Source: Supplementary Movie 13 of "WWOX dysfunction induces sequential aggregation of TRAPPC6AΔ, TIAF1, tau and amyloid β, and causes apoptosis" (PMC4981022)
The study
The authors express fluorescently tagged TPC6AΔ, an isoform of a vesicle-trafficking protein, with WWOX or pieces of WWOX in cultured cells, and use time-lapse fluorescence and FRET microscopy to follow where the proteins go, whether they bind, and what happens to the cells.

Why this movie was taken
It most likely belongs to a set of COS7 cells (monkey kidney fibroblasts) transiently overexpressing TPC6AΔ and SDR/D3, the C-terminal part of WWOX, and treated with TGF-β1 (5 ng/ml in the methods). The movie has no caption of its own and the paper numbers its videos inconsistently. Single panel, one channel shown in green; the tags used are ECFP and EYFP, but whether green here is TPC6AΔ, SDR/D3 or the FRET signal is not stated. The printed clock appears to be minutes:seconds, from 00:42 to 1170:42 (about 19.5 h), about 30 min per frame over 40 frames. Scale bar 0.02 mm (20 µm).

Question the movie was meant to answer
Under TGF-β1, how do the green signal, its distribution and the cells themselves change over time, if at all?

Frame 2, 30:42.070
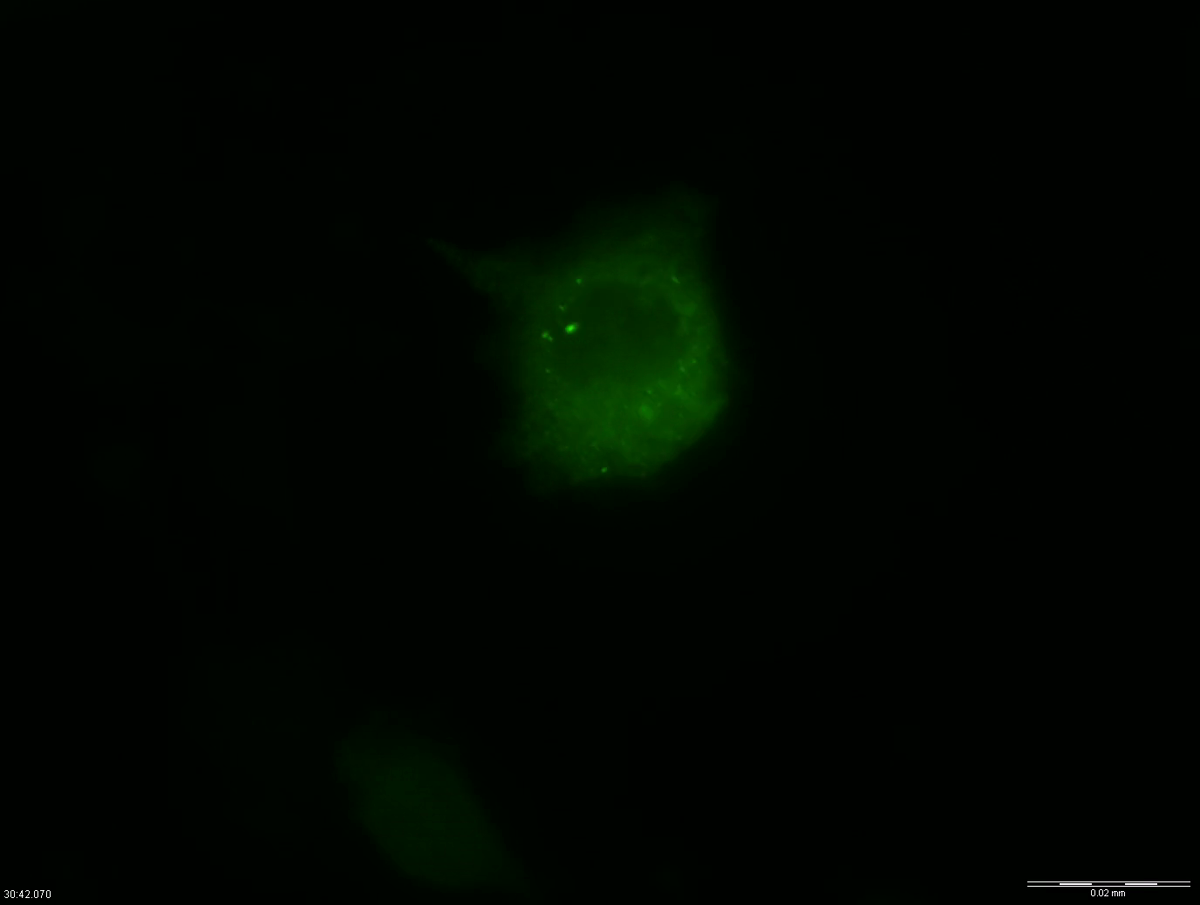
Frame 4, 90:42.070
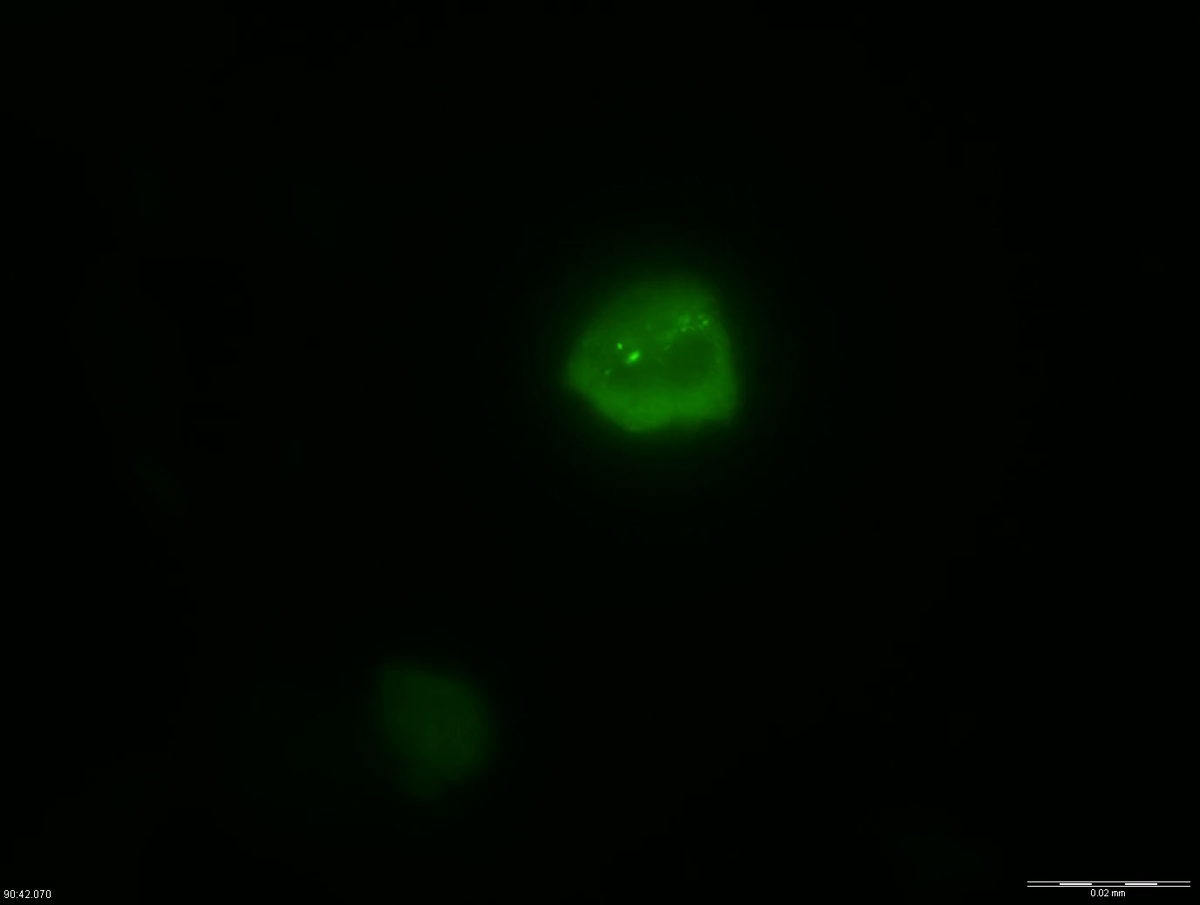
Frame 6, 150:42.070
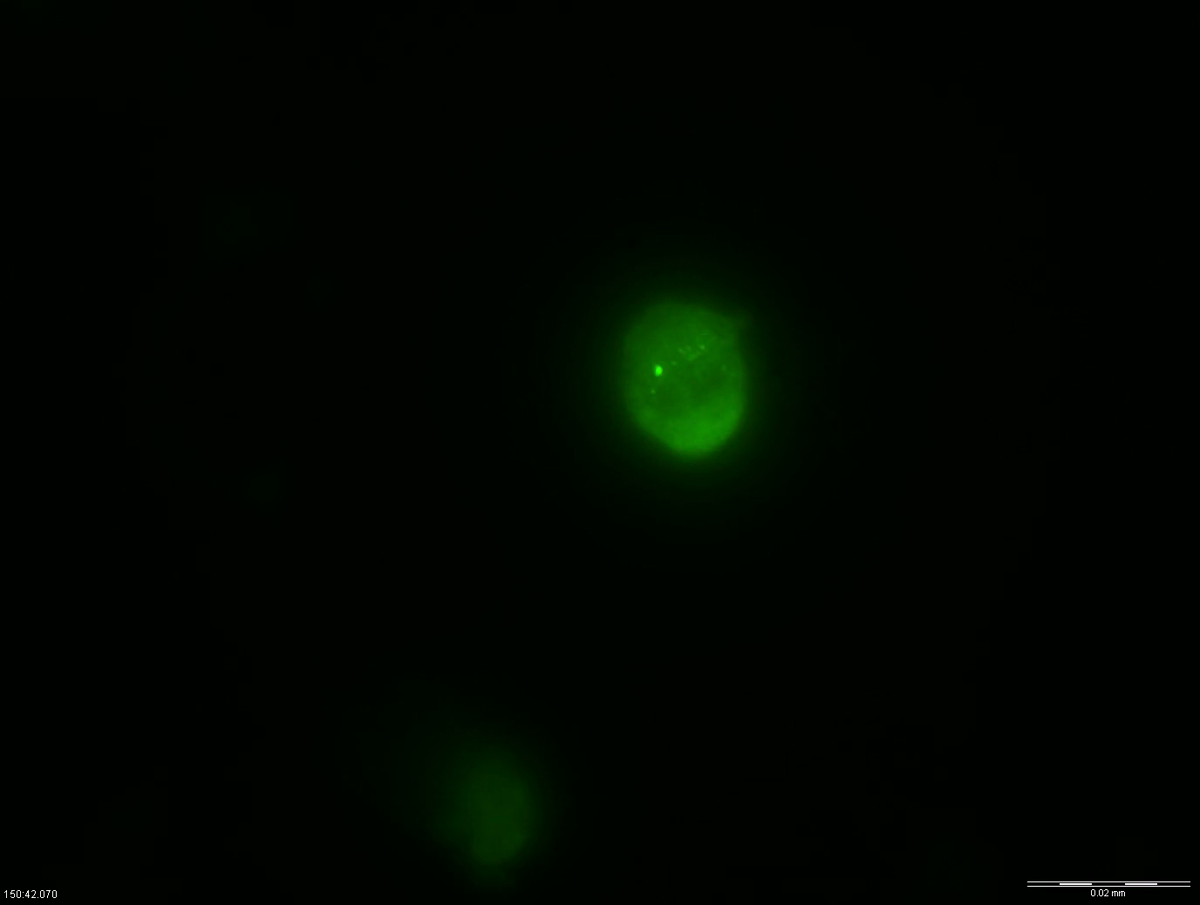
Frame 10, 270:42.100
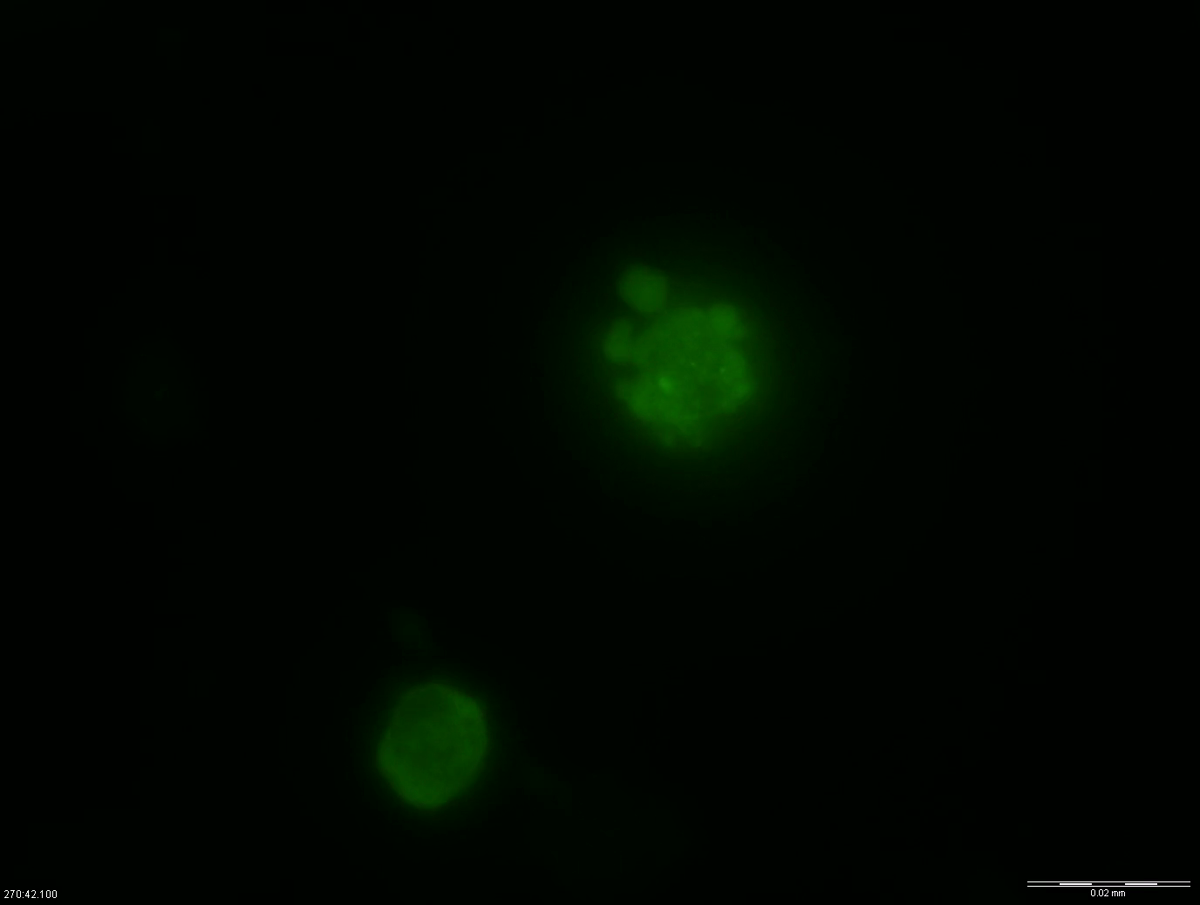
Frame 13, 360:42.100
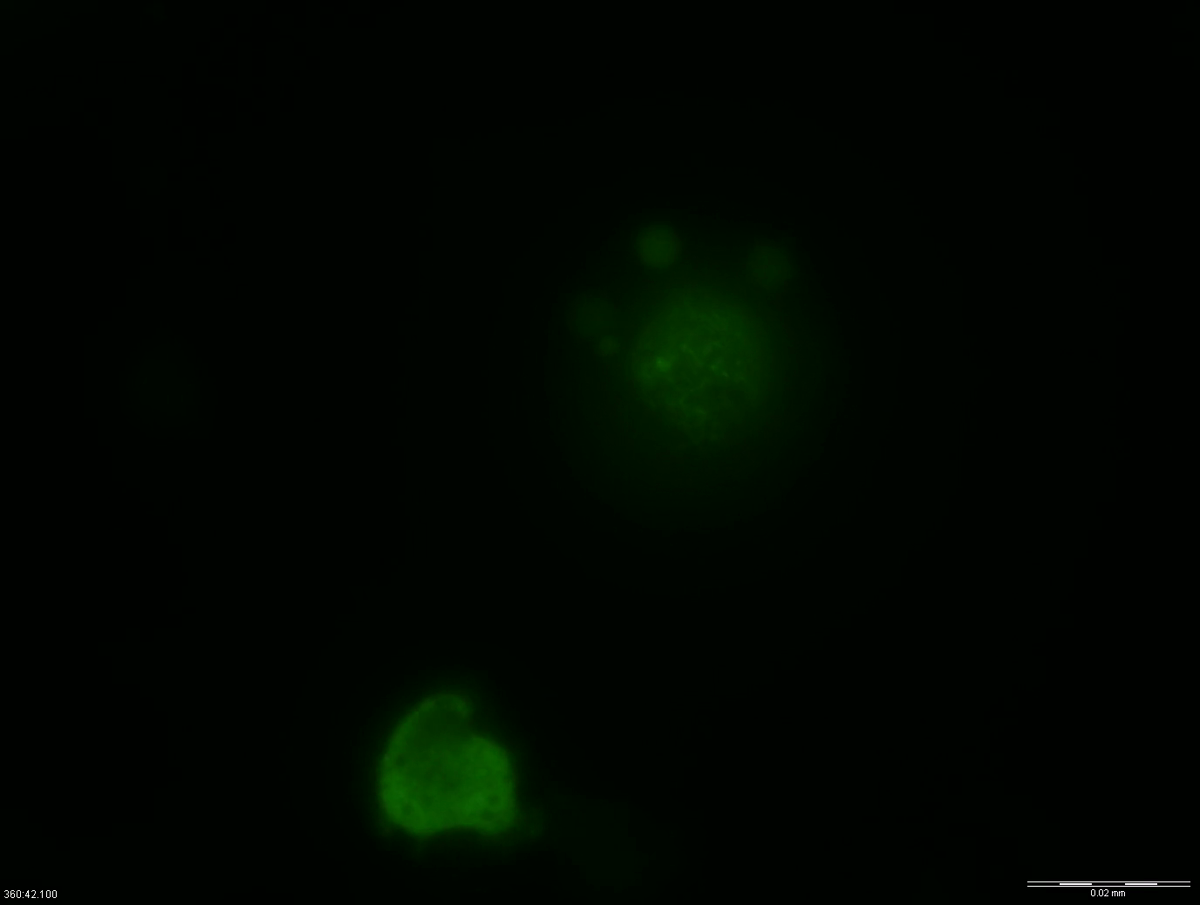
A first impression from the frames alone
A rounded, barely attached cell keeps accumulating tagged protein for many hours, then levels off before it blebs. Frames: the neighbour goes from barely visible to the brightest object, and the earlier measurement puts the rise in total light at about tenfold from 30:42 to 990:42. It is fastest while the cell is already rounded and slows hours before blebbing. The dead cell in the same field slowly fades, so a lamp change does not explain it. Knowledge: rounding and loss of adhesion often lower translation, while strong viral promoters and some stress pathways can raise transgene expression, and blocked degradation would also cause build-up. Inference: stress- or TGF-β1-driven expression, or failing turnover, may precede death. The background does not predict this.

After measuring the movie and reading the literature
Dying transfected cells brighten for hours, then stop
In one field where the cells are rounding up, four of the five cells measured brighten for hours and level off within about three hours of one another, which fits continuing production of the introduced proteins until the cells fail better than a special build-up that triggers death, although the cause was not tested.

What caused the rise could not be tested: none of the movies opened has a tag-only plasmid, an untreated field with this pair, or a block of synthesis or degradation. Two other fields opened, one untreated and one TGF-β1-treated, both dim overall rather than brighten, but carry other constructs.

The brightening itself is real. The neighbour's summed green light rises tenfold between frames 2 and 34, and 4.75-fold after it clears the frame edge. A dead cell in the same picture fades, so the lamp is not responsible. The curve bends before pixels clip; clipping then flattens it further.

The first reader's setting is only partly right. Bright field shows the cell round at frames 3-10, with a spread skirt afterwards and a smooth sphere only from frame 28, when the rise has stopped. Growth in absolute units is fastest while it is spread, but relative rates before and after differ little, 0.11 against 0.14 per frame.

The companion movies show the same field, and Figure 6b identifies green as SDR/D3 and blue as TPC6AΔ. Both rise in the neighbour until blue reaches its display ceiling. A touching third cell rises about fourfold in mean cyan and sixfold in green. Two faint, already round cells at the upper left also rise in cyan, 2.6-fold and 3.8-fold, against a flat blank spot. All four level off at about frames 25-30. The fifth, the upper cell, lyses early with no sustained rise. The count is four of five cells in one field.

Three of the four later die, which is compatible with the first reader's idea that accumulation precedes death. Yet the faint cells die at a small fraction of the neighbour's brightness, the third cell survives to the end, and the upper cell dies without a rise. The shared timing points instead to a condition common to the field.

The best explanation, inferred, is continuing expression from plasmids in COS7 cells one to two days after transfection, stopping as the culture fails. The faint cells may partly be autofluorescent. The nearest paper opened shows steady GFP rises in single unattached transfected cells; large T multiplies SV40-origin plasmids in another line. What is left as new is only the near-simultaneous stop in four cells.

The paper crops the upper cell alone and does not discuss the others. Dark particles of unknown identity fill the field within the first hour, so death specific to these proteins is hard to read from this field.

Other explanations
1. TGF-β1- or stress-driven expression (about 12%). For: 4 of 5 cells rise in a stressed, treated field, and 0 of 2 other fields rise: Movie 5 green sum 8.16M (frame 5) to 6.83M (25); Movie 6 6.24M (frame 5) to 3.74M (49). Against: Movie 6 was also TGF-β1-treated and falls overall. Neither is a matched control.
2. Failing degradation (about 10%). For: two different fusions rise together. Against: equally expected from synthesis; not separable here.
3. Build-up leads to death (about 8%). For: of the 4 rising cells, 3 then die: the neighbour blebs at frame 35, one faint cell is blebbing at frame 32 and the other has lysed by frame 38. Against: the brightness at failure differs enormously (faint cells die at a small fraction of the neighbour's level), the third cell has not visibly died by frame 40, and the upper cell dies without a sustained rise. The faint cells weaken a dose-to-death account but do not exclude it.
4. Optical causes: rounding, focus, display, or autofluorescence as the main cause (about 10%). For: the faint cells may be autofluorescent. Against: the neighbour's summed green rises 4.75-fold after frame 9 while area changes by tens of percent; the two faint cells are already round at frame 14 and still brighten 2.6-3.8-fold in cyan.
Context: dark particles fill the field between frames 1 and 3 (textured fraction 0.039 to 0.280; picture). Their identity cannot be told.

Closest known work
Nearest opened: PMC5775383, single-cell time-lapse of transiently transfected non-adherent CHO-S cells in agarose, where most GFP traces rise linearly in time, followed to 62 h. Same: steady rise in individual unattached cells. Differs: suspension line, mostly viable, no shared stop or death. Left as new: only the near-simultaneous flattening of four cells in one failing field.
PMC11082406 (opened): large T raises SV40-origin EGFP plasmid copies up to 20-fold in 293F. Same: a possible mechanism. Differs: no single-cell imaging, not COS7.
PMC6288153 (not opened; abstract opening): modelling of single-cell GFP translation after transfection.
PMC5386674 (not opened; abstract opening): WWOX complex and bubbling cell death.
Seven searches of titles and abstracts found no paper describing this sequence; that is a limited search.

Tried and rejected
Lamp or gain rise: rejected by the fading dead cell. Clipping as sole cause of the plateau: rejected, as green bends before it clips and unsaturated cyan in the third and two faint cells also flattens. FRET-only origin: rejected, since cyan also rises. Contact or halo between neighbours as the cause of the shared stop: rejected by the two distant cells. Cyan/green ratio drift as biology: dropped in the neighbour because cyan reaches its ceiling from about frames 10-16. Third-cell integrals after frame 30: not used, mask cut by the neighbour. Comparison with Movies 5 and 6: weak only. My earlier strong contrast between slow-while-round and fast-while-spread: narrowed, since relative rates are 0.107-0.108 versus 0.139.

